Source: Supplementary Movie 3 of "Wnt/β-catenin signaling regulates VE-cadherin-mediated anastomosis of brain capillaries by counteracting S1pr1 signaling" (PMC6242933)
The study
The authors block Wnt signaling in zebrafish embryos at chosen times, with the drug IWR-1 or a dominant-negative Tcf, and film the hindbrain vessels to test what Wnt signaling does in brain capillary development.

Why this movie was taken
It is the control (wild type, DMSO from 26 hours post fertilization, hpf) for a matching IWR-1 movie. Single panel, confocal, lateral view, anterior to the left. The movie list gives the marker as lifeact-GFP (endothelial actin), but the frames show white vessel outlines and red nuclei. This better fits the lines in the related figure: kdrl:ras-mCherry (endothelial membranes) and fli1a:nGFP (endothelial nuclei), recoloured. Start is given as about 32 hpf in the list, about 28 hpf in the figure. The stated interval is 15 min, but it is unsure for this file; the printed clock is too small to read. Scale bar appears to read 20 µm.

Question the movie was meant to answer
How do the endothelial cells of the hindbrain vessels behave over time in a control embryo?

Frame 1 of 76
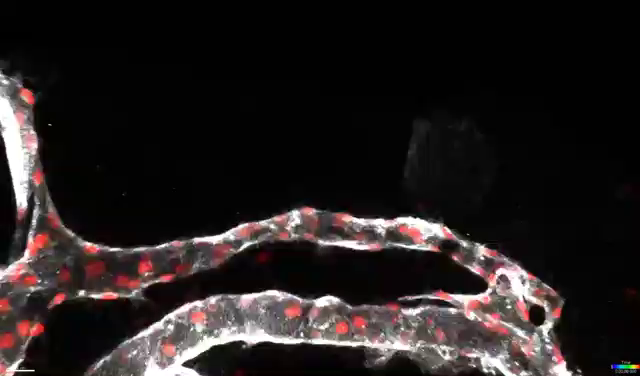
The endothelial cells here form the first large vessels around the hindbrain, before capillaries enter it. From its position, the long vessel arching toward the tail is probably the primordial hindbrain channel, a vein beside the neural tube. The vessel climbing at its anterior end is probably the middle cerebral vein, and the broad vessel below may be the lateral dorsal aorta. In other zebrafish work, channel cells become migratory tip cells under VEGF, pull followers dorsally into the brain, and join with neighbours and the basilar artery as central arteries. Neural Wnt ligands, acting through endothelial Gpr124, Reck and β-catenin, help cells enter the brain. This DMSO embryo keeps that signaling intact, giving the baseline for what IWR-1 disturbs.

At this moment the parent vessels are assembled but the hindbrain is essentially avascular. Bright membrane along both walls with a dimmer interior suggests that the channel is already an open tube, although blood flow itself is unlabelled. Many endothelial nuclei line it, some along its dorsal wall, so potential sprouting cells are in place. That wall is still almost smooth, with no clear sprout in the dark tissue above, which is unlabelled brain rather than empty space.

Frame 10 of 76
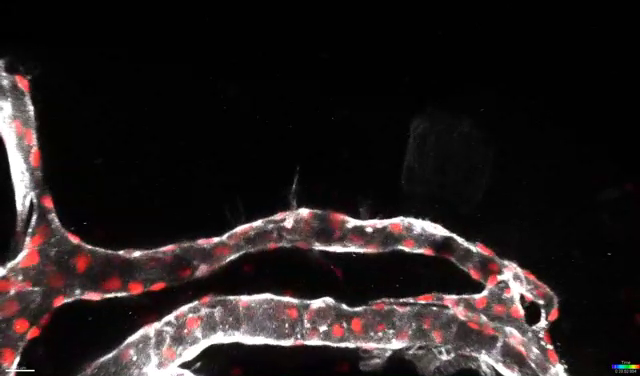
The channel's endothelial cells are starting to explore the hindbrain, the first step of sprouting. The dorsal wall, smooth at the start, first grew short hairs along its crest, then one protrusion outgrew the rest and now reaches about 30 µm into the brain. The printed clock puts this at about 27 min, so it grew at roughly 1 µm/min or faster. It carries membrane but no nucleus, so this is a cell extending filopodia, not yet a cell leaving the vein. Its weaker neighbours on either side suggest that several cells respond, probably to neural VEGF, with one candidate tip cell gaining a lead, perhaps through Notch-mediated competition.

The rest of the wall is also mobile. Near the middle cerebral vein, several nuclei shift anteriorly, and those on the dorsal wall climb into that vein while the vessel outline barely moves. This looks like endothelial migration within an intact tube. A rounded, membrane-rich profile crosses about 15 µm of that junction in some 6 min and then disappears, leaving no daughters, so it is more likely a loose cell passing through the lumen than a dividing wall cell.

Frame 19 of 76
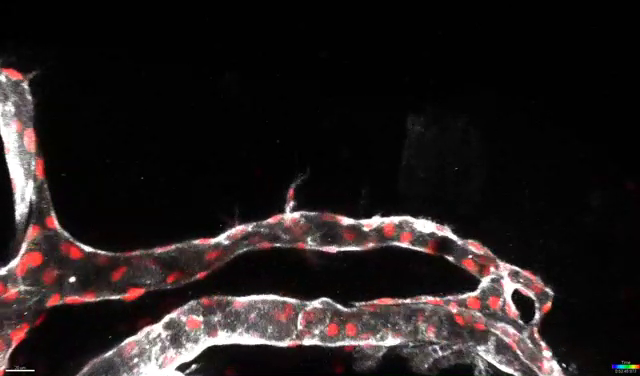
The leading dorsal cell is now committing its body to the hindbrain, moving from probing to migrating. Its protrusion stayed about 30 µm long for most of the interval, but its base thickened and, by the last frame, an elongated nucleus lies inside the stalk, just above the channel wall. The nucleus is probably being drawn in behind the leading edge, whose tip now bends toward the tail, suggesting active steering. With no second nucleus behind it, this is still a one-cell sprout. The faint neighbouring protrusions have not caught up, which fits a single dominant tip cell but does not show Notch inhibition.

Endothelial cells also keep climbing from the channel into the middle cerebral vein: one wall nucleus rises by about 20 µm while another follows from the channel roof. Fine protrusions now extend from the highest visible cell there. At the posterior junction, the gap between vessel branches widens, probably as endothelial cells remodel that connection.

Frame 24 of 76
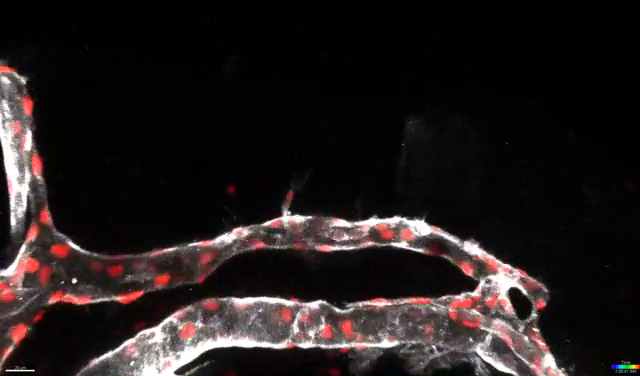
The channel still has only one committed sprout, and its cell is probing rather than advancing. Its nucleus stays near the base over these 15 min, while its tip spreads into several fine filopodia, probably sampling guidance cues before moving on. The faint protrusions on either side remain thin and hold no nucleus of their own.

A loose cell complicates the view beside the anterior protrusion. An elongated nucleus appears next to it just above the wall, then rounds and moves about 12 µm further dorsally in one frame, roughly 4 µm/min. It carries no visible endothelial membrane and no stalk to the vein, while the sprout's nucleus hardly moves. It is therefore probably a roaming, reporter-expressing cell, perhaps a macrophage, rather than a second endothelial cell leaving the channel, although a very thin stalk or a cell entering from another depth cannot be excluded. Its rounding gives no daughters.

In the middle cerebral vein, one wall nucleus climbs roughly 20 µm while those below barely rise, so the cells migrate individually rather than shifting as a sheet.

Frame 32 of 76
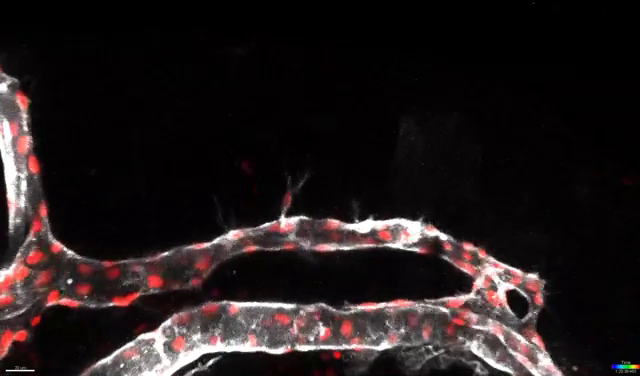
The leading sprout is still exploring rather than advancing. Its nucleus stays just above the channel roof while the distal filopodia separate into two diverging branches, probably as the tip cell tests alternative paths. Fine protrusions also rise from the roof on either side, so more channel cells are responding, although neither holds a clear nucleus.

Loose nuclei without membrane or stalk keep moving through the same tissue. One passes tailward toward the leader, a nucleus drops almost to the roof, and one rises again, in steps of about 20 µm per frame or roughly 7 µm/min. Others cross the dorsal brain and the space below the channel, and two lie at the roof together, so this is more than one cell. Such speed beside a nearly stationary sprout nucleus suggests roaming cells, perhaps reporter-expressing macrophages, not migrating endothelium.

Climbing into the middle cerebral vein has slowed to a few micrometres. At its base, one nuclear profile lengthens and resolves into two, one beside the wall. At 3 min per frame a mitosis should show a condensed stage over several frames, and none appears, so overlapping neighbours separating is more likely than division.

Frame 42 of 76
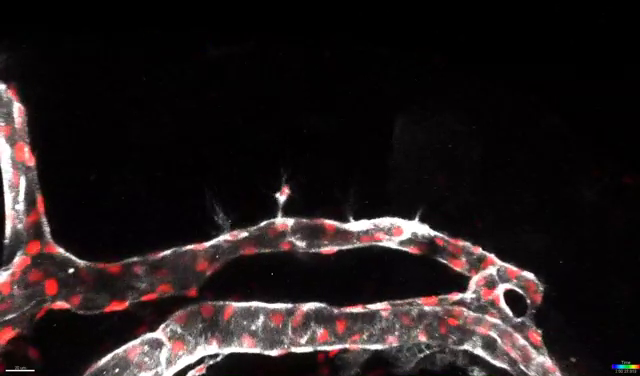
The leading sprout cell moves its body deeper into the hindbrain, although its reach hardly changes. Its nucleus climbs about 5 µm early in the interval and then stays roughly 20 µm above the channel roof, still joined to the vein by a thin membrane stalk. The filopodia splay in several directions around it and then become shorter and fewer. The cell is probably pulling its body up to its front before choosing a direction. Its rounding could also precede division, but no daughters appear.

More channel cells are probing. The anterior neighbour's branched tuft roughly doubles its reach to about 25 µm, and a distinct spike appears on the posterior roof, but neither holds a nucleus.

A stalkless nucleus travels about 110 µm dorsally and anteriorly in some 20 min and then leaves the view, supporting a roaming cell rather than a sprout. A second one appears in the dorsal brain and runs about 45 µm tailward in 6 min, so several such cells patrol the tissue. At the base of the middle cerebral vein, several endothelial nuclei rise only about 5 µm, so recruitment there remains slow.

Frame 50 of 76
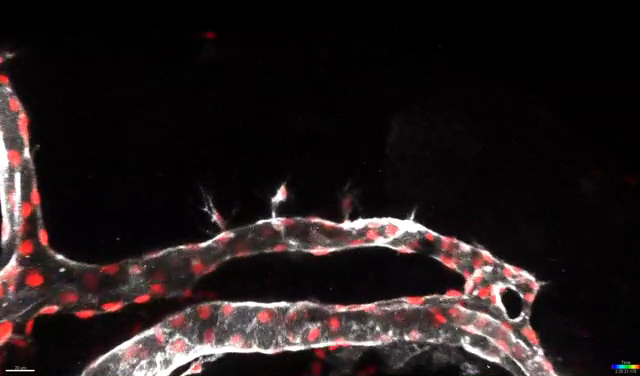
Two more endothelial cells are now moving their bodies out of the channel, so the first sprout no longer leads alone. A nucleus enters the base of the anterior sprout early in the interval and sits just above the roof; by the last frame a dimmer one lies about 10 µm up in the posterior neighbour. Both follow existing filopodia, as the first sprout did. The three lie roughly 40–50 µm apart, which fits local competition, perhaps through Notch, though uneven guidance cues could also space them. The leader's nucleus holds about 20 µm above the roof while membrane thickens around it, so it is not yet outpacing them.

Along the middle cerebral vein, one wall nucleus climbs more than 20 µm in about 24 min past a nearly stationary neighbour, and another rises from its base. On the channel's ventral wall, an elongated nuclear profile resolves into two; no condensed mitotic stage appears, so overlapping cells separating is more likely than a division.

A stalkless nucleus enters the dorsal brain and travels about 75 µm anteriorly in 15 min, far from any vessel. It need not be the one seen before, but its speed again marks a roaming cell.

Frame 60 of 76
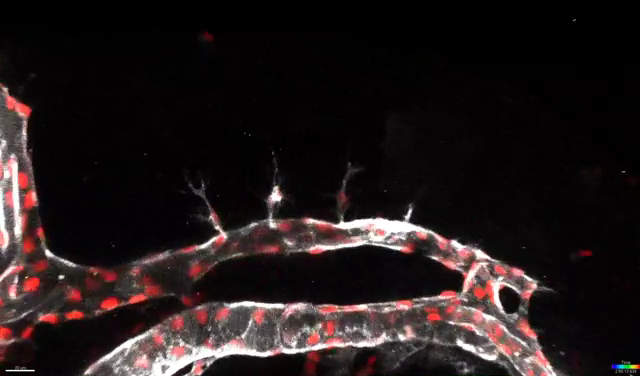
The three sprouts move from probing to directed extension into the hindbrain, and the original leader loses its lead. The posterior cell surges first, sending a single fine filopodium straight dorsally to roughly 55 µm above the channel within about 15 min. By the end its bright shaft is shorter and hooks toward the tail, probably as it steers. The anterior cell lengthens its tuft into a forked process about 50 µm long. Only late does the oldest sprout trade its splayed filopodia for one long dorsal extension.

Bodies lag behind tips: the posterior and anterior nuclei each advance only about 3–5 µm along their stalks, and the middle one holds at about 20 µm. These are still one-cell sprouts, none joined to another. Their similar advance argues against one stable tip cell suppressing its neighbours. The fourth, most posterior spike stays short and without a nucleus.

Endothelial cells still climb the middle cerebral vein unevenly, one by about 10 µm while lower neighbours barely move. The stalkless nucleus stays almost still, so its roaming is intermittent.

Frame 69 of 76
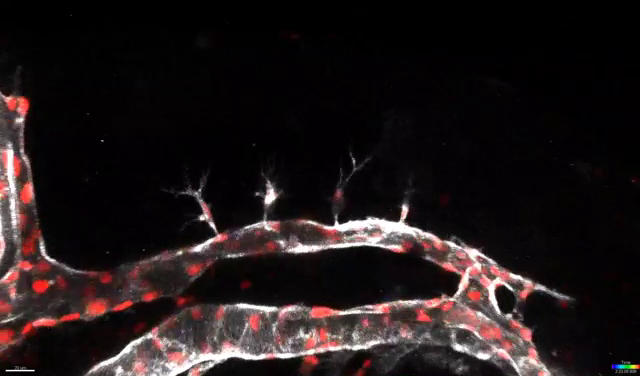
A fourth endothelial cell now moves its body out of the channel. The most posterior spike shows a nucleus at its base from early in the interval, and over about 25 min the nucleus rises slowly to nearly 10 µm above the roof while the tip lengthens to roughly 25–30 µm. Recruitment is therefore continuing, again with filopodia preceding the cell body.

The older sprouts mostly redirect their filopodia. The oldest cell's long dorsal extension proves temporary, shrinking early to a shorter, splayed tuft. Its posterior neighbour forms a Y with one arm leaning toward the tail, and the anterior cell adds a side branch near its nucleus. Their nuclei hardly advance and none touch, so these cells are probably still sampling guidance cues or seeking partners.

At the channel's tail end, a process lengthens by about 15 µm, so protrusion is not limited to the dorsal roof. In the middle cerebral vein, one wall nucleus climbs about 10 µm, and fine protrusions rise above the highest cells, which probably lead its dorsal growth.

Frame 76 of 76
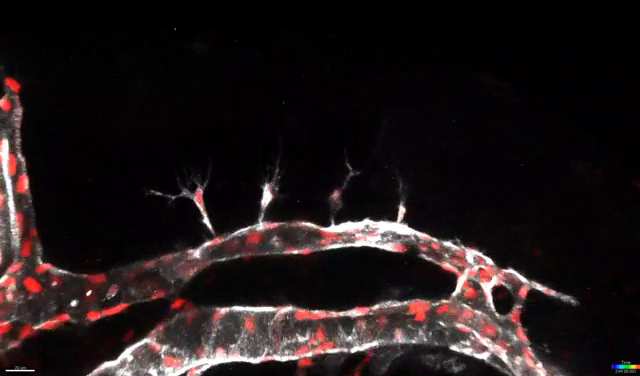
The anterior sprout now moves its cell body deeper into the hindbrain, joining the tip-then-nucleus pattern. Its nucleus rises about 10 µm, from the lower stalk to the base of its fork, while the low side branch disappears and an anterior process lengthens by about 10 µm. The cell has probably pulled its body up to its active front.

Elsewhere, filopodia turn over without comparable cell-body advance. The oldest sprout narrows and sends thin dorsal extensions again, its posterior neighbour loses most of its tailward arm, and the fourth nucleus stays low. The tail-end process now runs about 35 µm, and nuclear signal spreads into its base in the last frames, so a cell body may be following there too. The highest middle cerebral vein nucleus climbs over 10 µm late in the interval, supporting growth led from that tip. Small bright bodies come and go inside the channel, probably passing cells or debris in an open lumen.

After about 3 h 45 min, the control ends with four endothelial cells in the hindbrain, still tethered and unconnected: invasion is established, but no capillary network has formed. This is the behaviour to compare with IWR-1; Wnt's role cannot be judged from this movie alone.

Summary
Endothelial cells of the probable primordial hindbrain channel invade avascular brain by sending filopodia first and moving their nuclei in later. The printed clock advances about 3 min per frame, not the listed 15, so the movie covers about 3 h 44 min. Four sprouts in that time fit other zebrafish work, where central arteries start sprouting at about 32 hpf and average four per hindbrain side by 36 hpf [PMC4456509].

The channel roof is nearly smooth at the start (frame 1). A filopodial protrusion is about 30 µm long by 27 min (frame 10), and a nucleus lies in it by 54 min (frame 19). That cell's nucleus then stays about 20 µm above the roof by about 2 h (frame 42). Two neighbours move nuclei into existing protrusions by about 2 h 25 min (frame 50), all three extend by about 2 h 55 min (frame 60), and a fourth follows by 3 h 25 min (frame 69). Filopodia keep extending, splaying and retracting. Meanwhile, endothelial cells climb the probable middle cerebral vein unevenly, and fast nuclei without endothelial membrane, perhaps macrophages, roam the tissue. The movie ends with four tethered, unconnected cells (frame 76). In other zebrafish work, such cells go on to build central arteries.

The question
Control endothelial cells leave the channel one by one, probe with filopodia, draw their nuclei up behind the tips, and remain joined to the vein by thin stalks. Frames 19, 42, 60 and 76 show this sequence best; frame 1 shows the nearly smooth starting roof.

The movie answers the question partly. It clearly shows sprouting and entry into the brain, but stops before sprouts join, form lumens or carry flow; a longer dorsal control movie of this study does show sprouts joining. No sprout division is seen, and the nuclear pairs that appear in parent vessels are more likely overlapping cells separating. The exact starting stage remains uncertain. One control embryo cannot show what Wnt signaling does. In the matching IWR-1 movie, channel cells also probe and bring nuclei into the brain, with three sprouts by its end, so any difference at this step needs several embryos matched by clock time, not frame number.

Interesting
1. The four sprouts arise roughly 35–50 µm apart (frame 76). Notch-mediated competition or patterned neural cues could space them. I am confident of the separation, but not of its regularity from four sprouts. Test: measure spacing across embryos, with Notch inhibition and mosaic *dll4* loss, and map spacing against *vegfaa* and hindbrain segment reporters.

2. The first sprout loses its lead while neighbours catch up (frames 42–60): its nucleus hardly moves for nearly an hour while its filopodia turn over within minutes. It may be waiting for a guidance cue or partner, or preparing to divide. The stall is clear; its cause is unknown. Test: keep the 3 min interval but film until sprouts meet, with a cell-cycle reporter and a basilar artery marker, and ablate neighbours.

3. A process at the channel's tail end reaches roughly 35 µm, running tailward rather than dorsally into the hindbrain (frame 76). It may be seeking another vessel under different cues. The extension is clear, but its target and its identity as a single cell are uncertain. Test: photoconvert its cells, follow them with arterial and venous reporters, and compare its growth under IWR-1.

